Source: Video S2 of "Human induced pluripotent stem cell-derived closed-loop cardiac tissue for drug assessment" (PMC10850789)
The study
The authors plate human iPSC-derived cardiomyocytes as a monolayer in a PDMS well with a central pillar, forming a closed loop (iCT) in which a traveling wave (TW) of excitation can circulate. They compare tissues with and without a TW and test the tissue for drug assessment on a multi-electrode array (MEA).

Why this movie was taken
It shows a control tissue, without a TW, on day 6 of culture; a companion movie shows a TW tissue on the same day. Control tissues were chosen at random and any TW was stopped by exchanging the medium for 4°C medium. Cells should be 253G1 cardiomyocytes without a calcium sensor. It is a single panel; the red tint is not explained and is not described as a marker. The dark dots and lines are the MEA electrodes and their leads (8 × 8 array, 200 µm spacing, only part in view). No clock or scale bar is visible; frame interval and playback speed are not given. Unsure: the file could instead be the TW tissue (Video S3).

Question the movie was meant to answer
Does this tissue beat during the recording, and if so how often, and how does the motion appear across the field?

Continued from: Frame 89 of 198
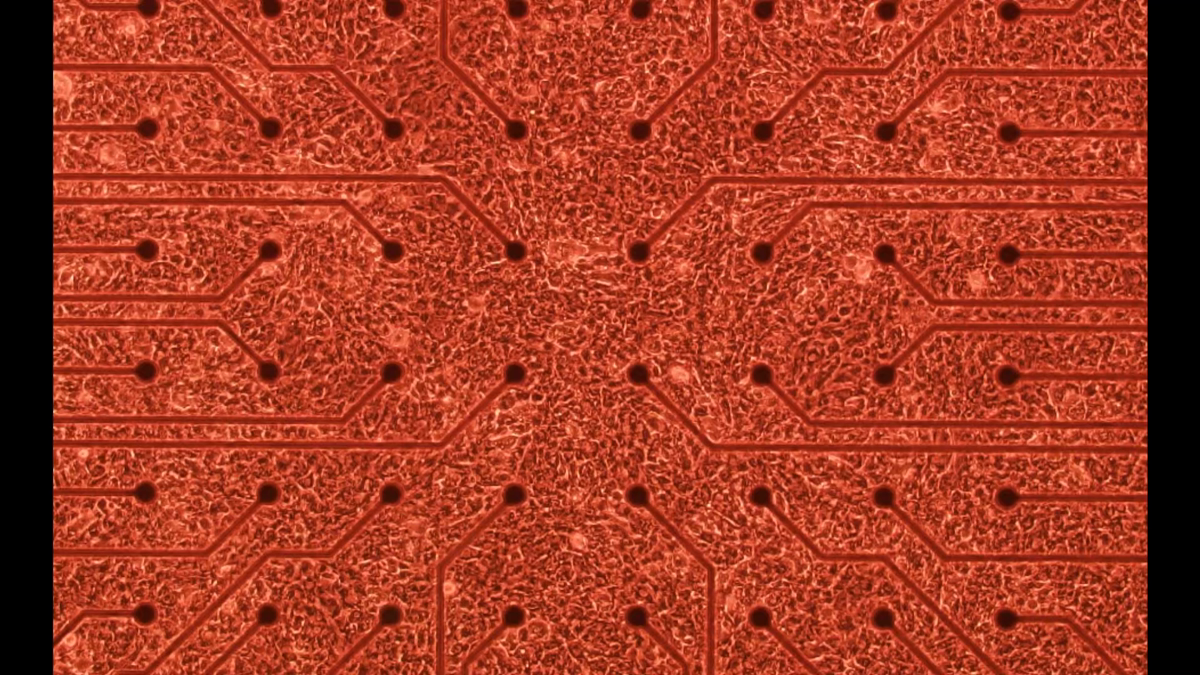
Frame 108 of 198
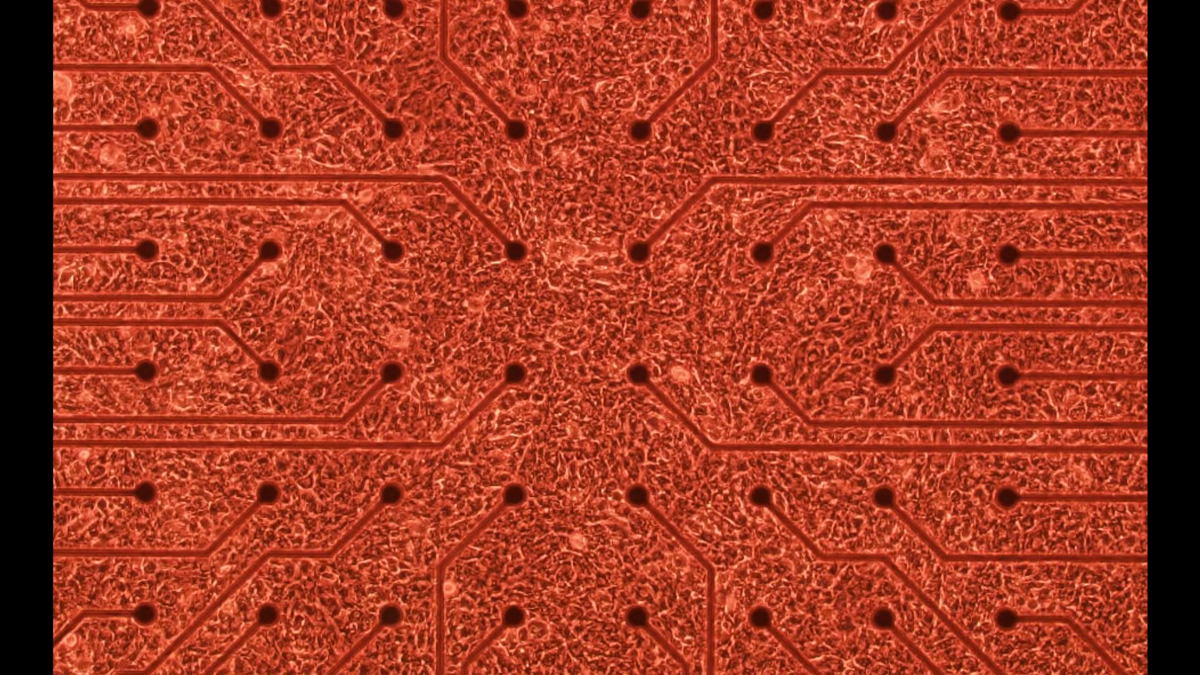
The cardiomyocytes hold their second contraction and begin to let go. From frame 89 to 108 the borders stay displaced, close to the maximum until about frame 96, then sagging to about 70% by frame 108. The comparative stillness here belongs to a sustained contraction and not to a resting sheet.

This plateau repeats the first beat's in height and time course. Cross-bridges probably keep cycling as long as the action potential and the calcium transient last, so the slow sag would follow falling calcium. With no calcium sensor this remains inference. The repetition also shows no visible fatigue or build-up of contracture from one beat to the next. Long contraction followed by long rest still fits intrinsic pacing better than rapid re-excitation by a circulating wave.

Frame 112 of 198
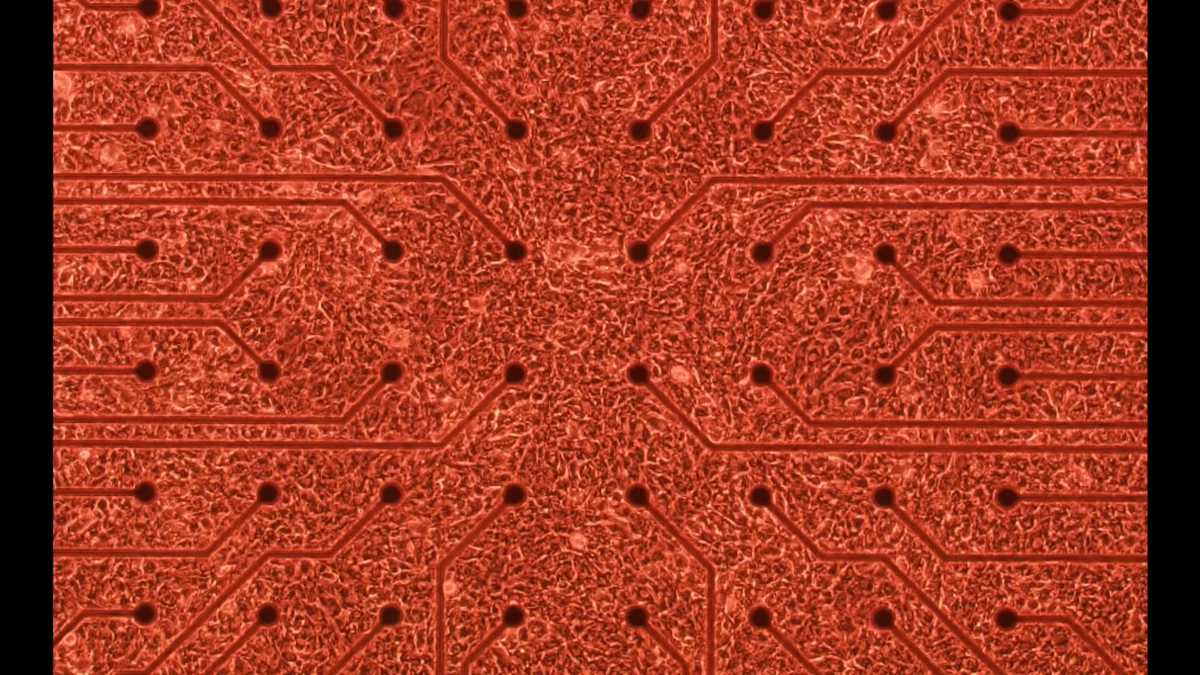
The cardiomyocytes relax quickly from their second contraction. From frame 108 to 112 displacement falls from about 70% to about 20% of its maximum, and borders across the field slide back toward rest. The fine borders and dark cell centres below the pale patch change as part of that recoil.

The order of relaxation seen in the first beat returns: the left side passes half relaxation near frame 109.6, the centre about half a frame later and the right side near frame 110.8. Contraction had begun nearly together, so the delay arises mainly in how long cells stay contracted. Differences in action potential length, calcium reuptake or mechanical load are possible causes. In another iPSC-cardiomyocyte sheet, relaxation spread from the centre although contraction was nearly synchronous [PMC7511828], so an ordered relaxation does not need a circulating wave.

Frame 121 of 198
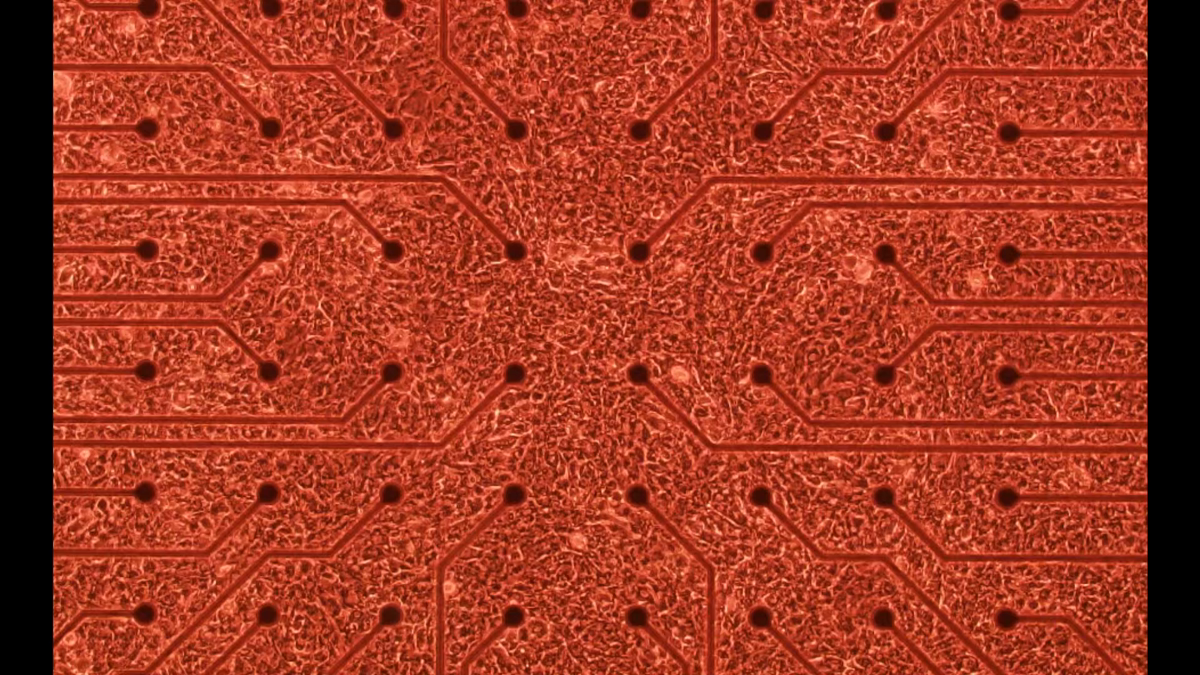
The cardiomyocyte sheet settles through the slow tail of its second relaxation. From frame 112 to 121 the remaining displacement shrinks from about 20% to about 6% of the peak, as the borders below the pale patch and elsewhere creep the last fraction of a micrometre home. No new contraction starts.

The fast recoil had already been completed, so most cross-bridges have probably detached, and what remains is slow calcium clearance or viscous creep of cells and matrix. The same two-phase return followed the first beat, which makes it a stable property of this tissue. Cells approach the places they held before the beat, so adhesion and resting length are preserved.

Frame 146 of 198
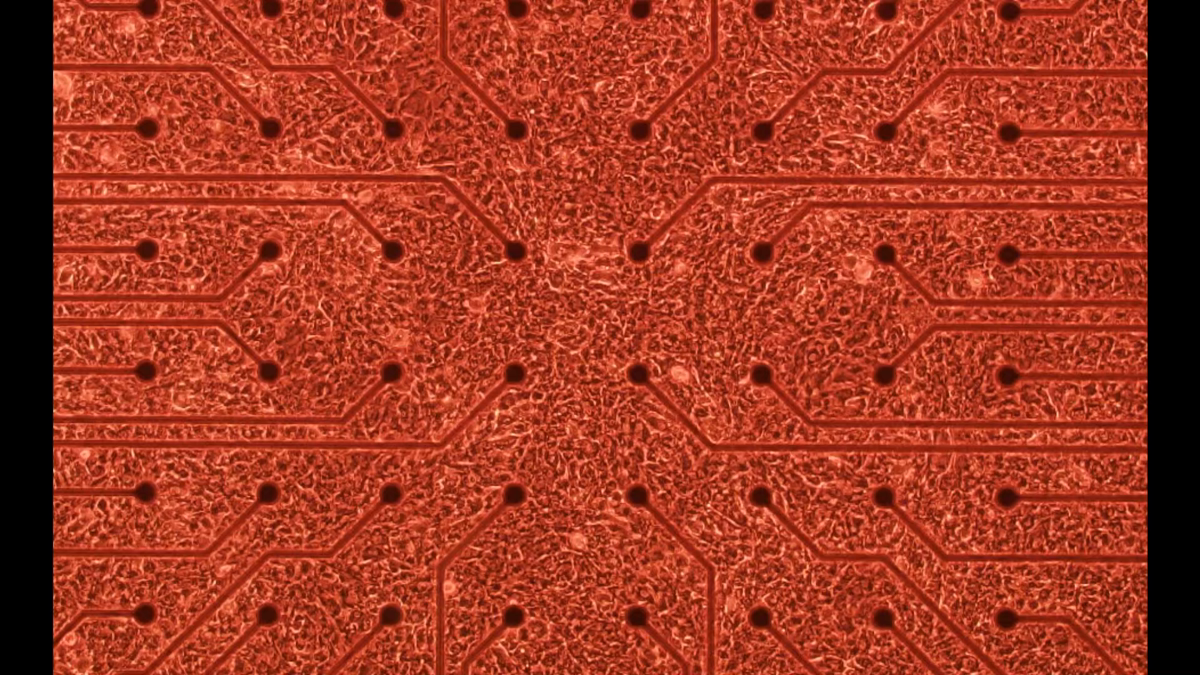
The cardiomyocyte sheet completes its relaxation and rests. From frame 121 to 146 the last few percent of displacement disappear by about frame 137, and no part of the sheet contracts; the pale rounded cells among the right-hand electrodes and the thin cells between the leads are back in their resting places.

This is diastole between beats: low calcium and few engaged cross-bridges are expected, while pacemaker cells somewhere in the tissue probably depolarize slowly toward threshold. Because left, centre and right rest together, no region beats on its own rhythm, which argues that gap-junction coupling holds the sheet as one unit. The rest before the second beat was of similar length. If the 64-frame interval repeats, the next contraction should begin near frame 148.

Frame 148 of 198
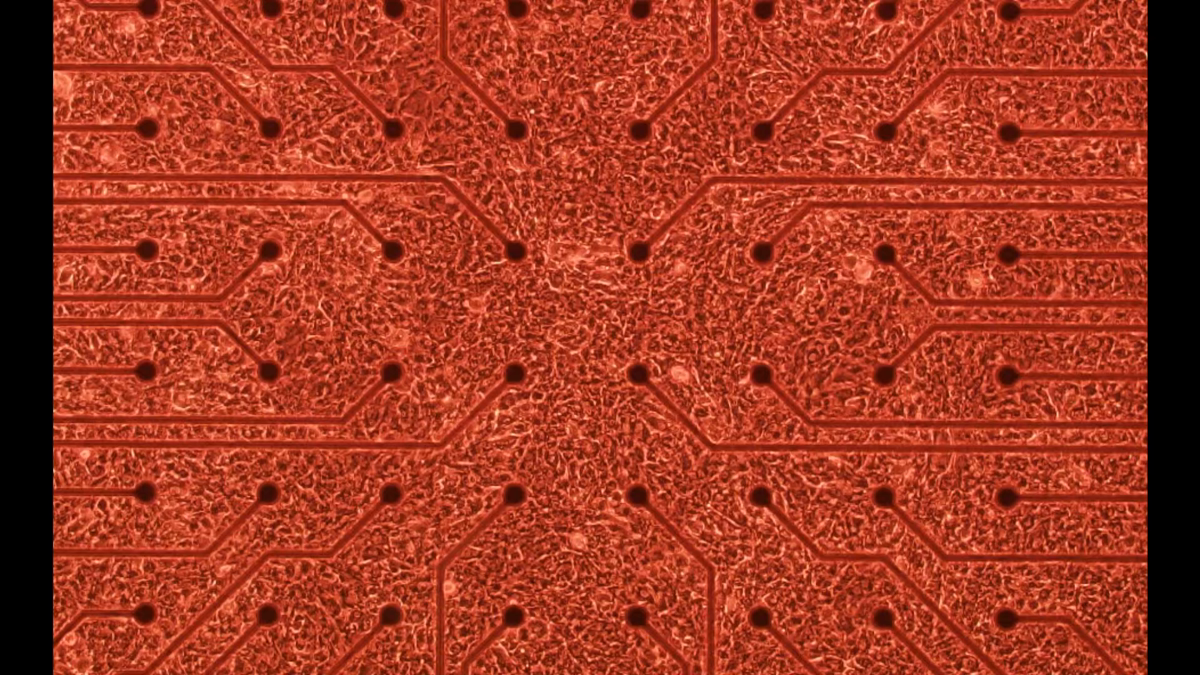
The cardiomyocyte sheet is still at rest at the end of its diastole. Across these three consecutive frames, the branched border among the left-hand electrodes, the pale rounded cell to its lower right and the cells of the centre and right keep their resting places, and no shared movement has begun.

The first two contractions started 64 frames apart, at frames 20 and 84, so a steady pacemaker would bring the next at about this time. Pacemaker cells are probably near threshold, with calcium in the working cells still low. Nothing in the sheet shortens ahead of the rest, so no early contracting focus can be seen in view.

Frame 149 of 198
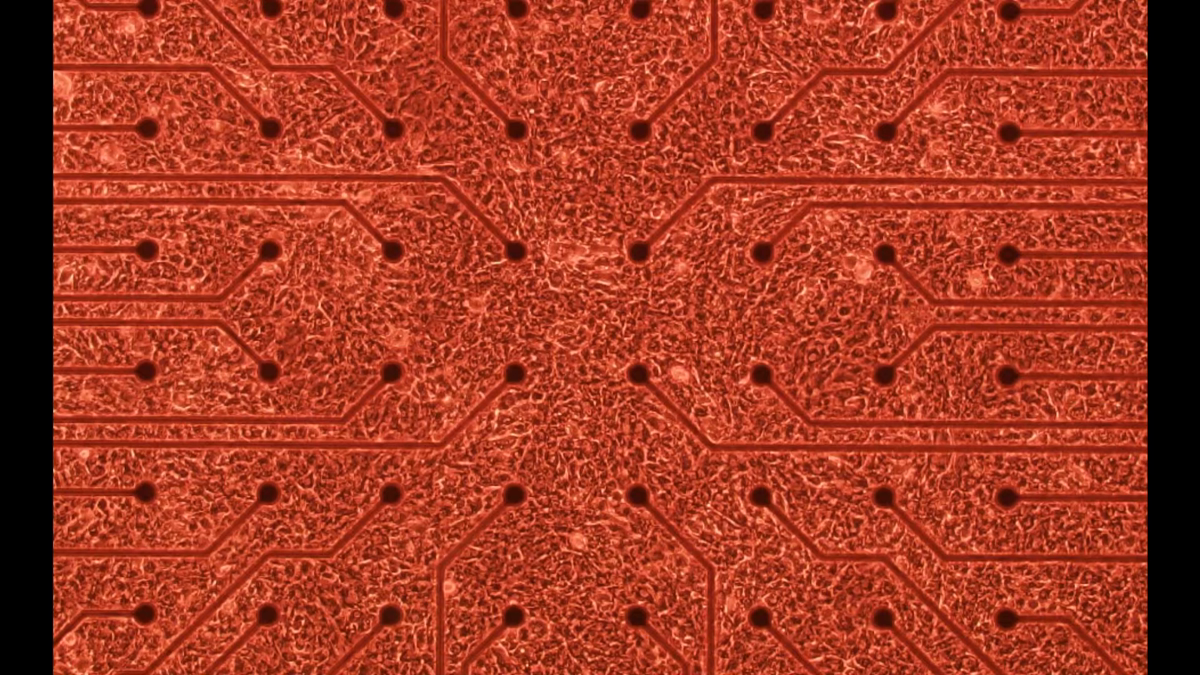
The cardiomyocyte sheet begins its third contraction. In this single-frame step borders across the field leave their resting places together, reaching about a fifth of full displacement in the directions of the earlier beats, while the electrodes stay fixed. The slight changes in fine border sharpness are the visible side of this movement.

The start comes 65 frames after the second contraction began, and that one came 64 frames after the first, so the sheet is beating regularly to within about a frame. Regular firing after a long rest is what a single dominant pacemaker region would produce, with gap junctions bringing the rest of the sheet along. Its position is not visible, because left, centre and right again start within about one frame.

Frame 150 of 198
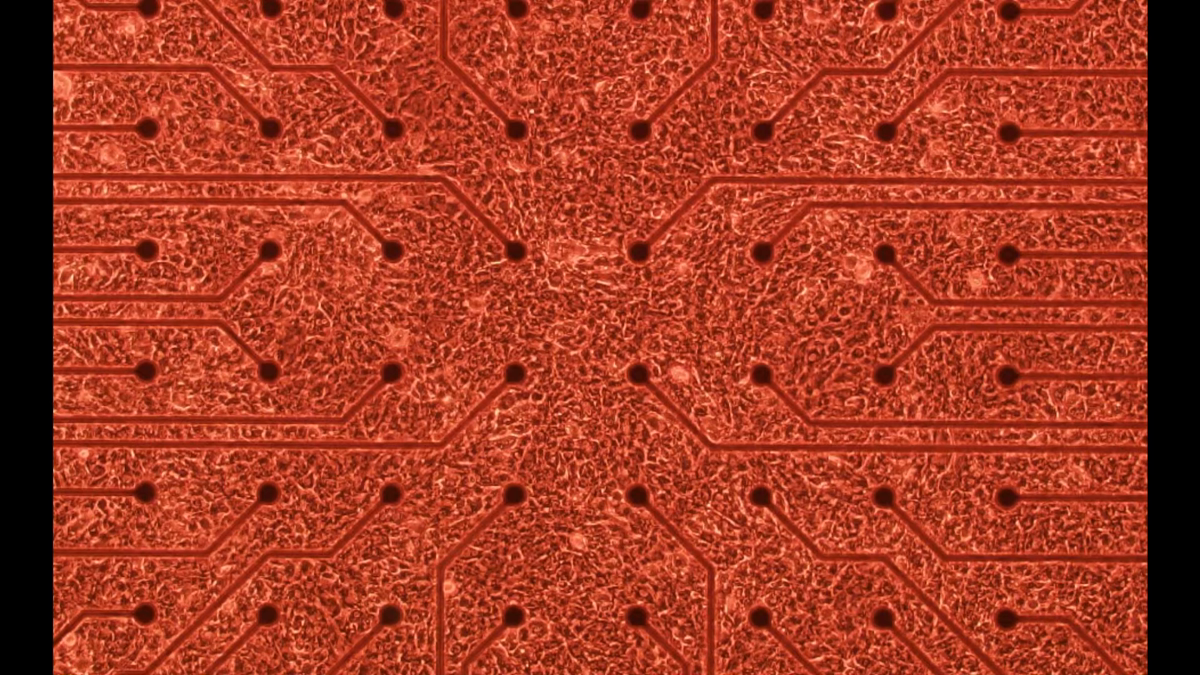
The cardiomyocytes shorten rapidly in the third contraction. In this one frame displacement rises from about a fifth to about 60% of its full size, the steepest single step of the beat so far. Borders among the left-hand, central and right-hand electrodes all move, each patch in its own repeated direction.

Most of the sheet passes half of its travel around this frame, so the apparent shift of activity from left to right of centre is not a slow wave of shortening. Excitation probably crosses the field in about a frame or less, and calcium release then recruits cross-bridges nearly together. Measured at half contraction, the three beats are 64.2 and 64.9 frames apart. The rounded body beside the lower central electrode again hardly moves, probably because opposing pulls nearly balance there.

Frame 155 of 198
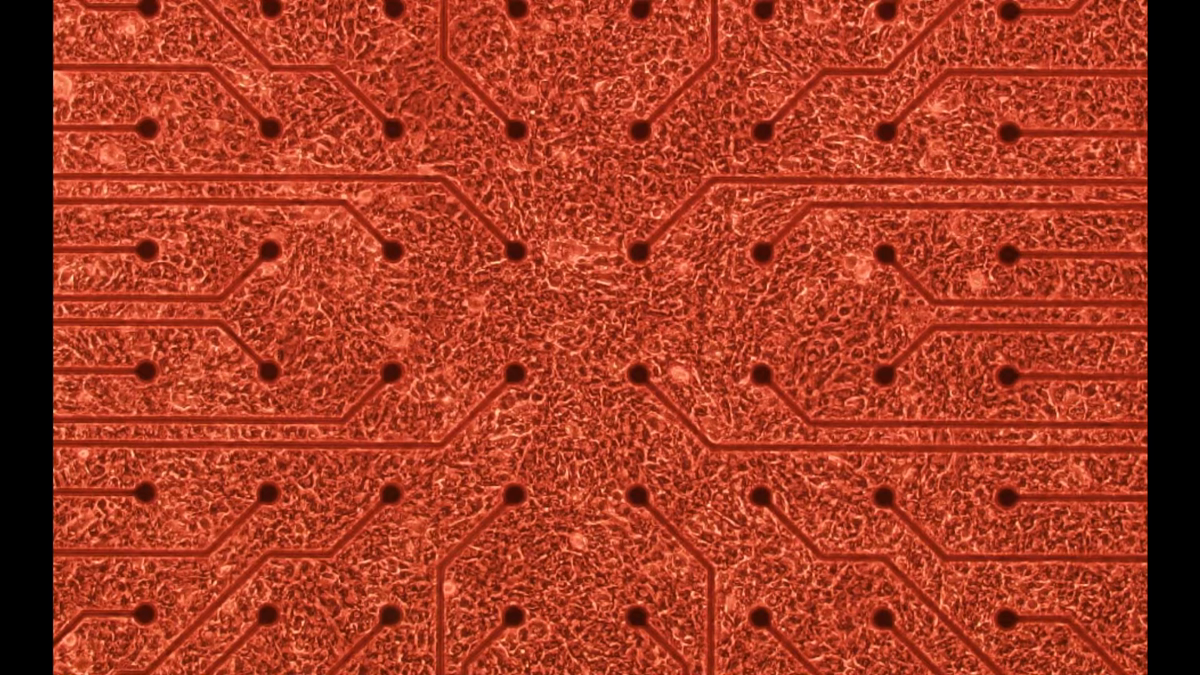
The cardiomyocytes reach the peak of the third contraction. From frame 150 to 155 displacement climbs from about 60% to its maximum, with most cells about 0.8 µm from rest and the cells near the lower left-hand edge about 3 µm. The pale, spread patch between the upper central electrodes is displaced by nearly 2 µm, while the rounded body beside the lower central electrode moves little.

The pattern of directions and distances matches the first two beats almost exactly. The tissue therefore appears to be excited in full each time, without failed patches or beat-to-beat alternation of contraction strength. Because some patches shorten while adjoining patches are stretched, the whole field gains no net area change: the sheet works nearly isometrically overall, although its cells visibly move. An unequal balance of force between neighbouring cells would explain this.

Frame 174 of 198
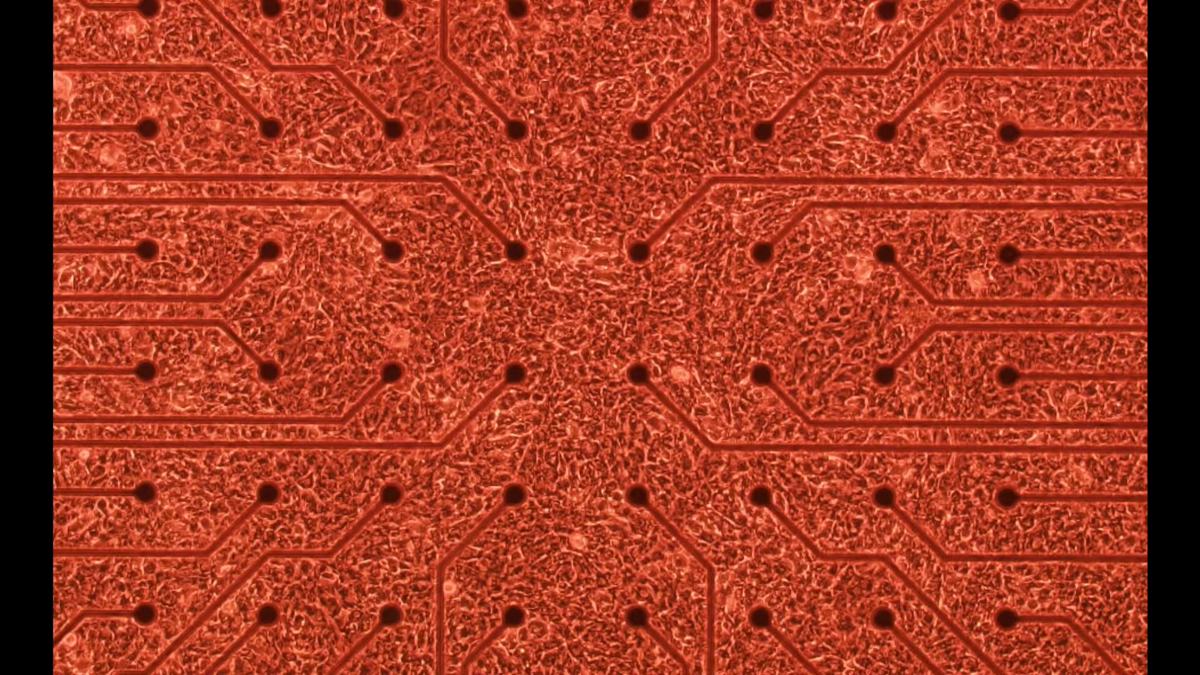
The cardiomyocytes hold the third contraction and then begin to relax. From frame 155 to 174 displacement stays near its maximum until about frame 162, sags to about 75% by frame 172 and drops to 60% at frame 174, when the cells on the left are reaching half relaxation and those on the right are still more displaced.

The plateau and the start of relaxation repeat those of the earlier beats, so contraction duration is as regular as the interval between beats. Cross-bridges are probably detaching as calcium falls, first on the left. That side relaxes first in every beat, so the order is probably built into the tissue, for example by a regional difference in action potential length, calcium reuptake or mechanical load. The three contractions are alike in size, with no sign of fatigue or contracture.

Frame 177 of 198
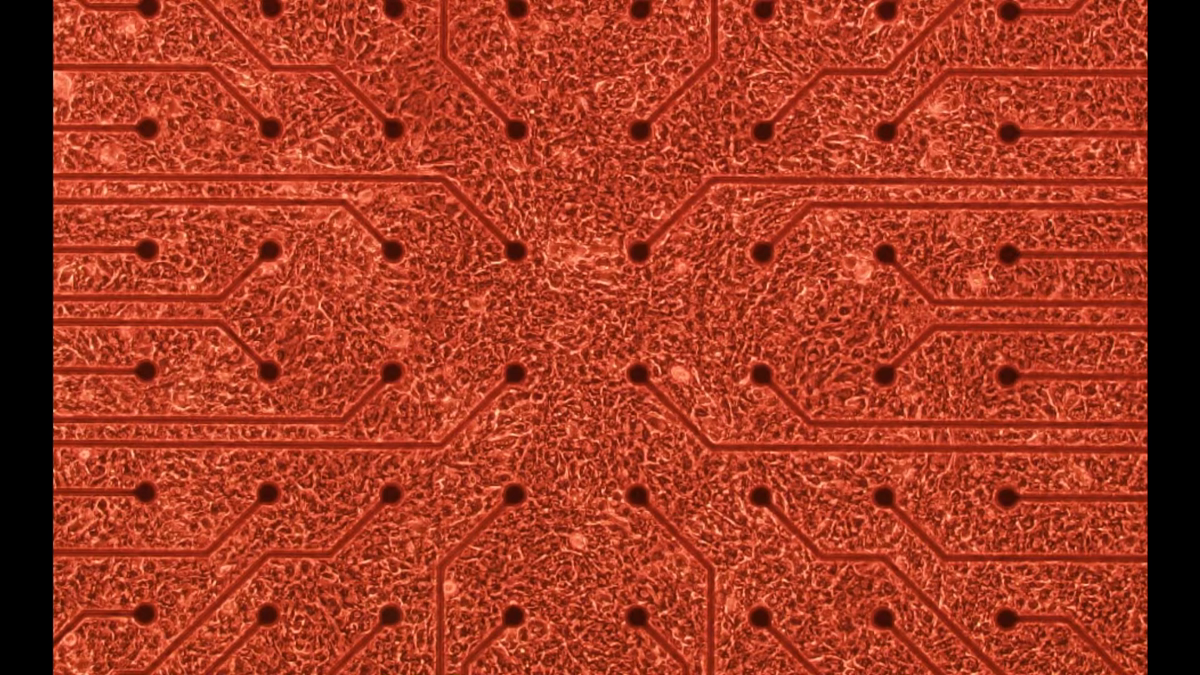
The cardiomyocyte sheet goes through the fast relaxation of its third beat. Through each consecutive frame from 174 to 177, borders move back toward rest and displacement falls from about 60% to about 20% of the peak. The right-hand cells pass half relaxation about one and a quarter frames after those on the left, as in both earlier beats.

Calcium reuptake and cross-bridge detachment probably release the tension, and the stretched substrate and neighbouring cells pull the borders home. As earlier, half-contraction and half-relaxation are about 25 frames apart, a little under two-fifths of the cycle. Contraction starts nearly together but ends in an order, so what varies across the field is mainly how long cells stay contracted.

